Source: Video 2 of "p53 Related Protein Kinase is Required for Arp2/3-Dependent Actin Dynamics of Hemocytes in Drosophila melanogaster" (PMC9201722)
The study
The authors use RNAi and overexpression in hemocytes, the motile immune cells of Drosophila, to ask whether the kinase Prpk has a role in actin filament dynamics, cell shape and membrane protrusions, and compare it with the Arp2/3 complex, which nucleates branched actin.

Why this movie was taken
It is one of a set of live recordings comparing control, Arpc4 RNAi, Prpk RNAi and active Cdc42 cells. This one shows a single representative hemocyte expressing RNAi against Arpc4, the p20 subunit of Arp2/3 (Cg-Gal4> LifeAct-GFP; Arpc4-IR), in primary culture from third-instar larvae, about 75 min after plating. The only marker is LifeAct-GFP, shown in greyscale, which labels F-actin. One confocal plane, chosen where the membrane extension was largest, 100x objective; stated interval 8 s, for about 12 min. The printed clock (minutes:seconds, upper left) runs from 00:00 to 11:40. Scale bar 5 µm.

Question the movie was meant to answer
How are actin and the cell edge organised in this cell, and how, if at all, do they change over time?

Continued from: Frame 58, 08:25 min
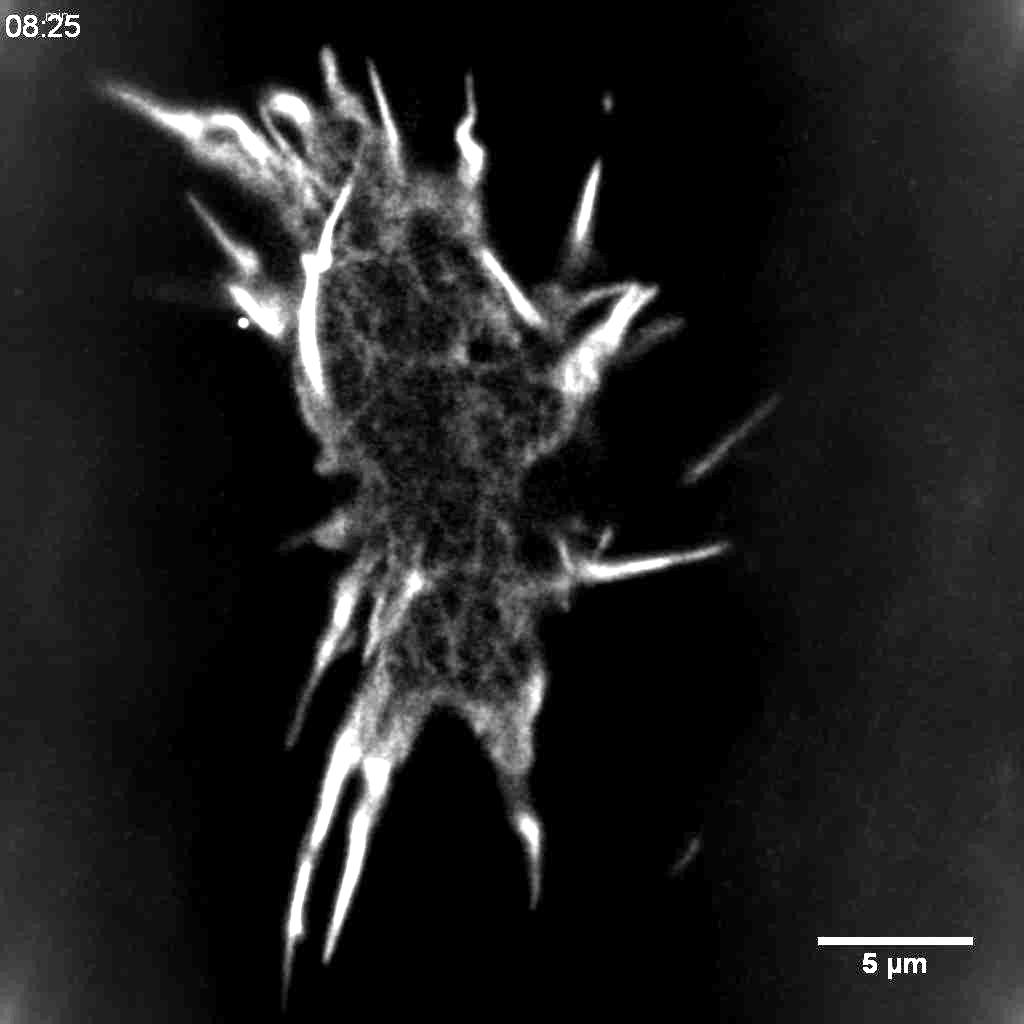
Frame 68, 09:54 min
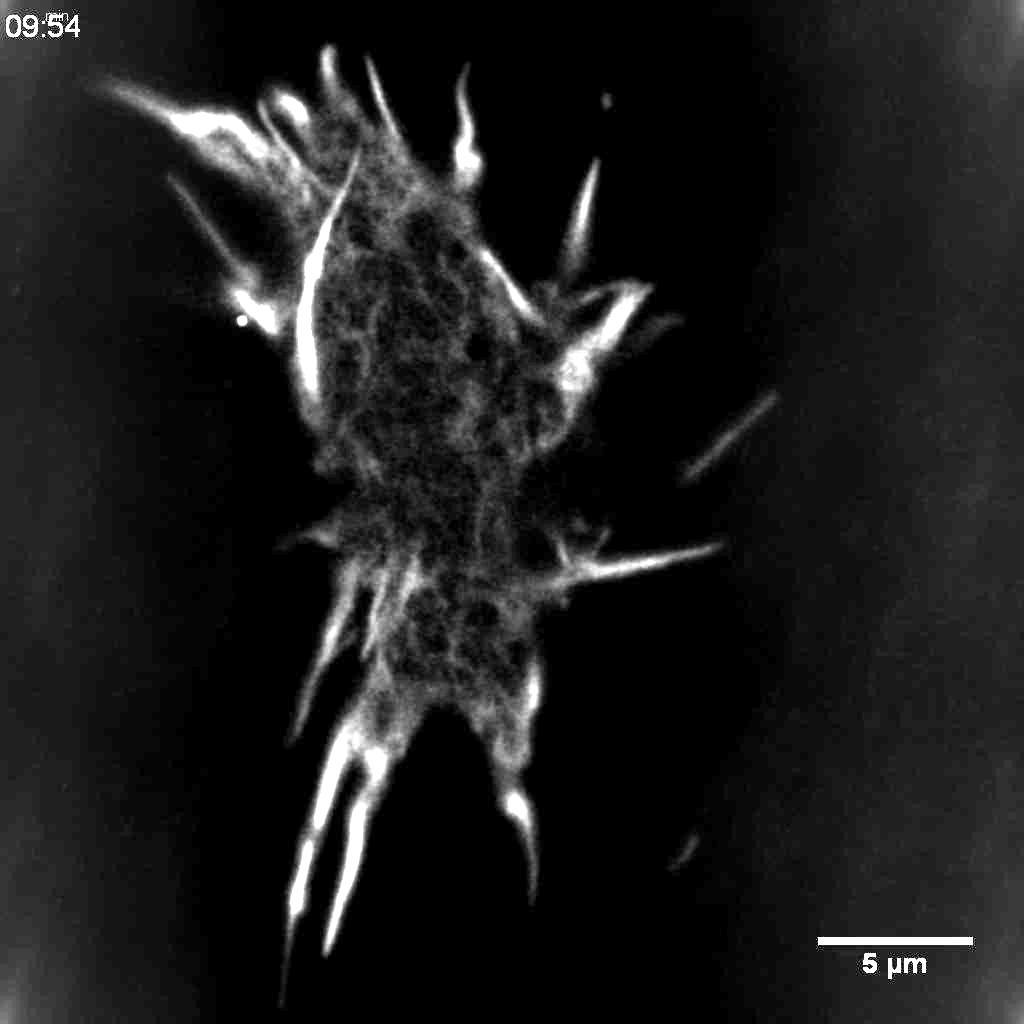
The hemocyte is relieving several of its buckles while its spikes stay in place, so the rise in buckling was not progressive. The knob on the flank bundle fades from about 09:09, leaving a smooth curve by 09:54. The S-shaped spike straightens, its tip advancing about 0.2–0.3 µm, with a knob left at its base; the gap separating it from the flank bundle persists.

The two knobbed trailing spikes are the most informative: each knob moves roughly 0.5–0.7 µm toward the body while its tip stays nearly fixed. On the longest one, a dim notch nearer the body moves with the knob at almost the same speed, about 0.4–0.5 µm/min, so the shaft is probably sliding inward as a unit. That favours retrograde flow or bundle withdrawal over a single travelling bend. Another thin spike lengthens by about 0.8 µm as its shaft dims, so it may be elongating, sliding or tilting.

At the heavily spiked end, the arch closes against the longest spike, perhaps by cross-linking. LifeAct signal drops across the whole cell early in the interval, so fading of single inner strands is not informative here. Still no lamellipodium forms.

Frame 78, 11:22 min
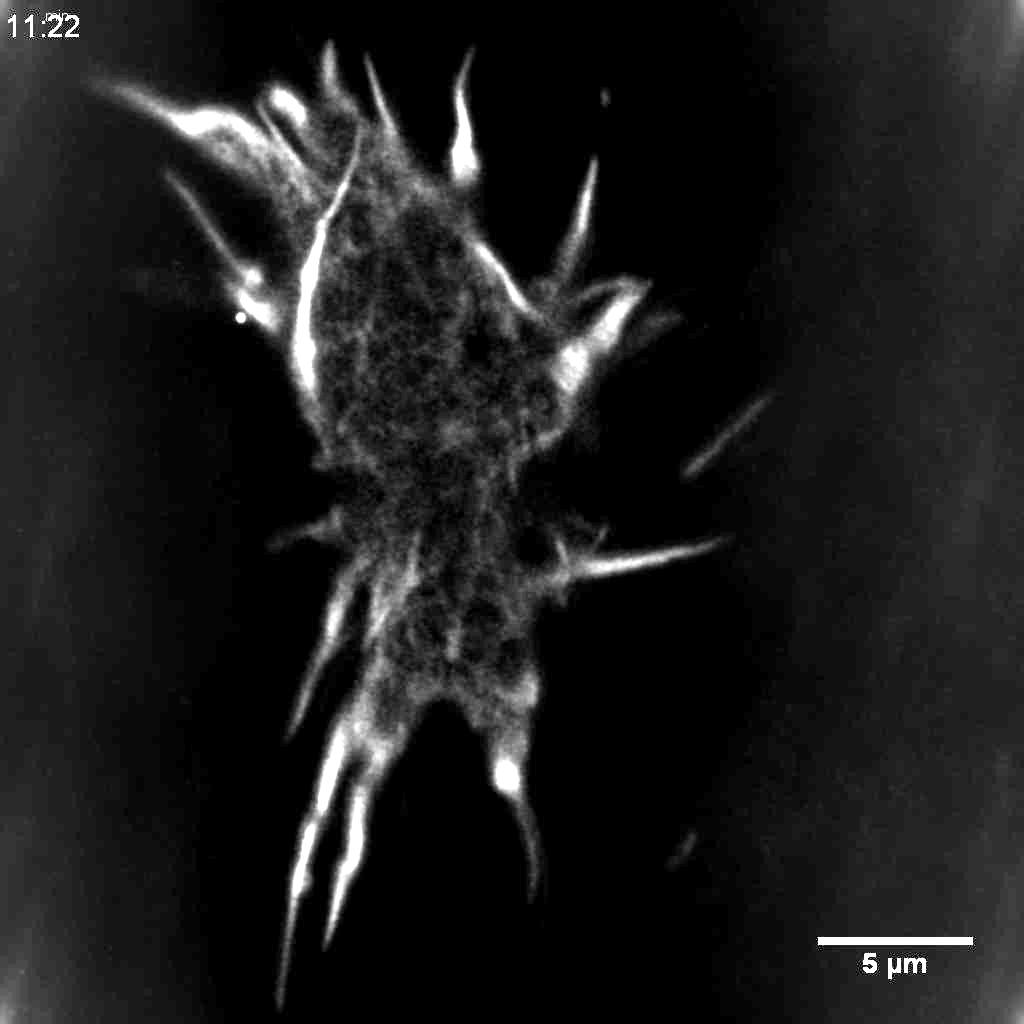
The hemocyte keeps carrying actin inward along its trailing spikes while their tips hold position. The knob on the curved spike moves about 0.9 µm toward the body, near 0.6 µm/min, and becomes rounder. The knob and the notch on the longest spike each move about 0.5 µm, keeping nearly the same spacing. Two marks travelling together strengthen the case for inward sliding of the bundle. The thin shaft left beyond the curved spike's knob keeps its brightness, so filaments still span it, although far fewer than in the thick bundle. Assembly at the tip may therefore maintain a thin shaft but does not rebuild the thick bundle.

The neighbouring trailing spike loses its dense basal F-actin and develops a kink by 10:56, so buckling and relief continue together. Near the heavily spiked end, the formerly S-shaped spike gains about 0.5 µm while its basal knob stays put, which fits elongation or further straightening.

Inside the trailing body, a short strand appears by 10:38 and persists as another dense strip at the adjacent edge contracts and fades. Actin is therefore turning over without remaking the edge: after more than 11 min, no lamellipodium has formed. This fits impaired Arp2/3 branching, though one cell cannot prove the cause.

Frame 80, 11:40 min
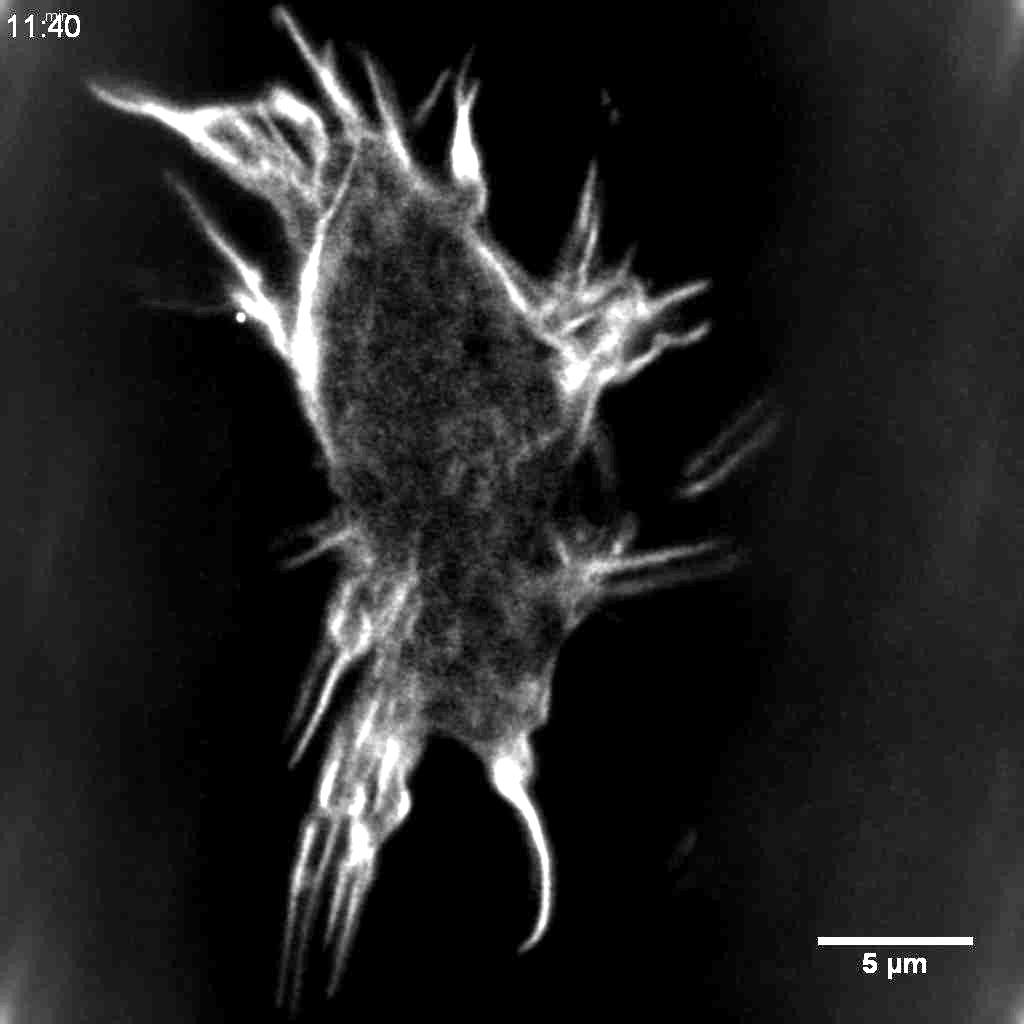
The hemocyte keeps its spiky edge to the end, and the apparent burst of protrusion is not growth. Within 18 s a spike about 5 µm long appears at the heavily spiked end, a brush of short spikes replaces the forked pair, the curved trailing spike becomes long and bright again, and even the detached-looking spike doubles. All of these match the cell as it stood in the opening seconds. This frame therefore superimposes the starting state on the current one, the same fault that doubled the first frame, and it gives no evidence of late filament assembly or of a focus shift.

For the same reason, the smoother body does not mean that the internal pores have closed, and the long curved spike does not show that its dim shaft had been hidden outside the plane. What can be read is what continues from 11:22: the flank bundle, the clustered spikes at both ends and the smooth or concave cortex between them. No broad lamellipodium appears, leaving the cell with dynamic bundles, consistent with impaired Arp2/3 branching.

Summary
A hemocyte sets its outline by balancing branched actin, known to drive lamellipodia, against bundled actin, which supports spikes. This Arpc4-RNAi cell keeps a body with clustered LifeAct-rich spikes throughout and makes no broad lamellipodium. Individual spikes turn over: one shortens by 01:28 and partly regrows between about 05:00 and 06:56, while others bend most strongly by 08:25 and partly straighten by 09:54. Throughout, thick F-actin in the trailing spikes moves toward the body. A swelling on the longest one travels at about 0.5 µm/min at first, and the thick end of the curved one retreats about 4 µm between 02:48 and 11:13, also near 0.5 µm/min. Inside, an F-actin focus lasts about 2 min (01:37–03:32), and fine strands and pores develop gradually until about 04:43.

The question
Actin is organised mainly as tapering bundles at a discontinuous edge, with a weaker internal meshwork. The overall architecture persists, but spikes shorten, lengthen and bend, bundles slide inward, and inner strands rearrange. For example, the upper arm of the forked pair loses 0.8–0.9 µm between 02:39 and 09:54, mostly before 03:59. The frames at 02:39, 05:28 and 09:54 show this best. 00:00 and 11:40 blend the movie's start and end and should not be used to measure change. The field also drifts by about 0.7 µm and the signal dims, so small shifts and fading need care. The movie answers the descriptive question clearly for the edge in this plane, but only partly for individual spikes, which can leave it. The matching control recording shows a rounded cell rimmed by a continuous actin-rich sheet, and loss of lamellipodia is the known result of suppressing Arp2/3-mediated polymerisation in Drosophila macrophages [PMC8714073]. Attributing this cell's state to Arp2/3 loss still needs many cells and confirmed knockdown, and spike formation was not recorded.

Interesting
First, thick bundles withdraw while a thin shaft still reaches a nearly fixed tip, in the curved spike from about 04:43 and in a shorter one at up to 0.8 µm/min (05:10–06:56). On the longest spike a knob and a notch move inward together, keeping their spacing within about 0.2 µm (08:25–11:22), which favours sliding of the shaft over a travelling bend. Tip assembly may maintain the thin shaft but does not replace the thick bundle. I am confident of the motion, less of the motor. Photobleached marks, with formin, Ena or myosin II inhibition, would test it.

Second, some spikes may be retraction fibres and not growing filopodia. The movie gives only weak support: once drift is removed, the clear cortex between spikes retreats by just 0.1–0.3 µm between 03:59 and 09:54, and an earlier apparent loss at the concave flank is mostly a dim, blurred patch fading. Membrane and adhesion markers, z-stacks and recording from plating would distinguish them.

Third, diffuse internal F-actin becomes a porous network, mostly between 00:17 and 04:43. Contraction, bundling or organelles excluding actin could produce it, as could slow focal drift. I am fairly sure of the pattern and unsure of its cause. Volumetric imaging with myosin II, membrane and vesicle markers, plus Rok inhibition, would help.

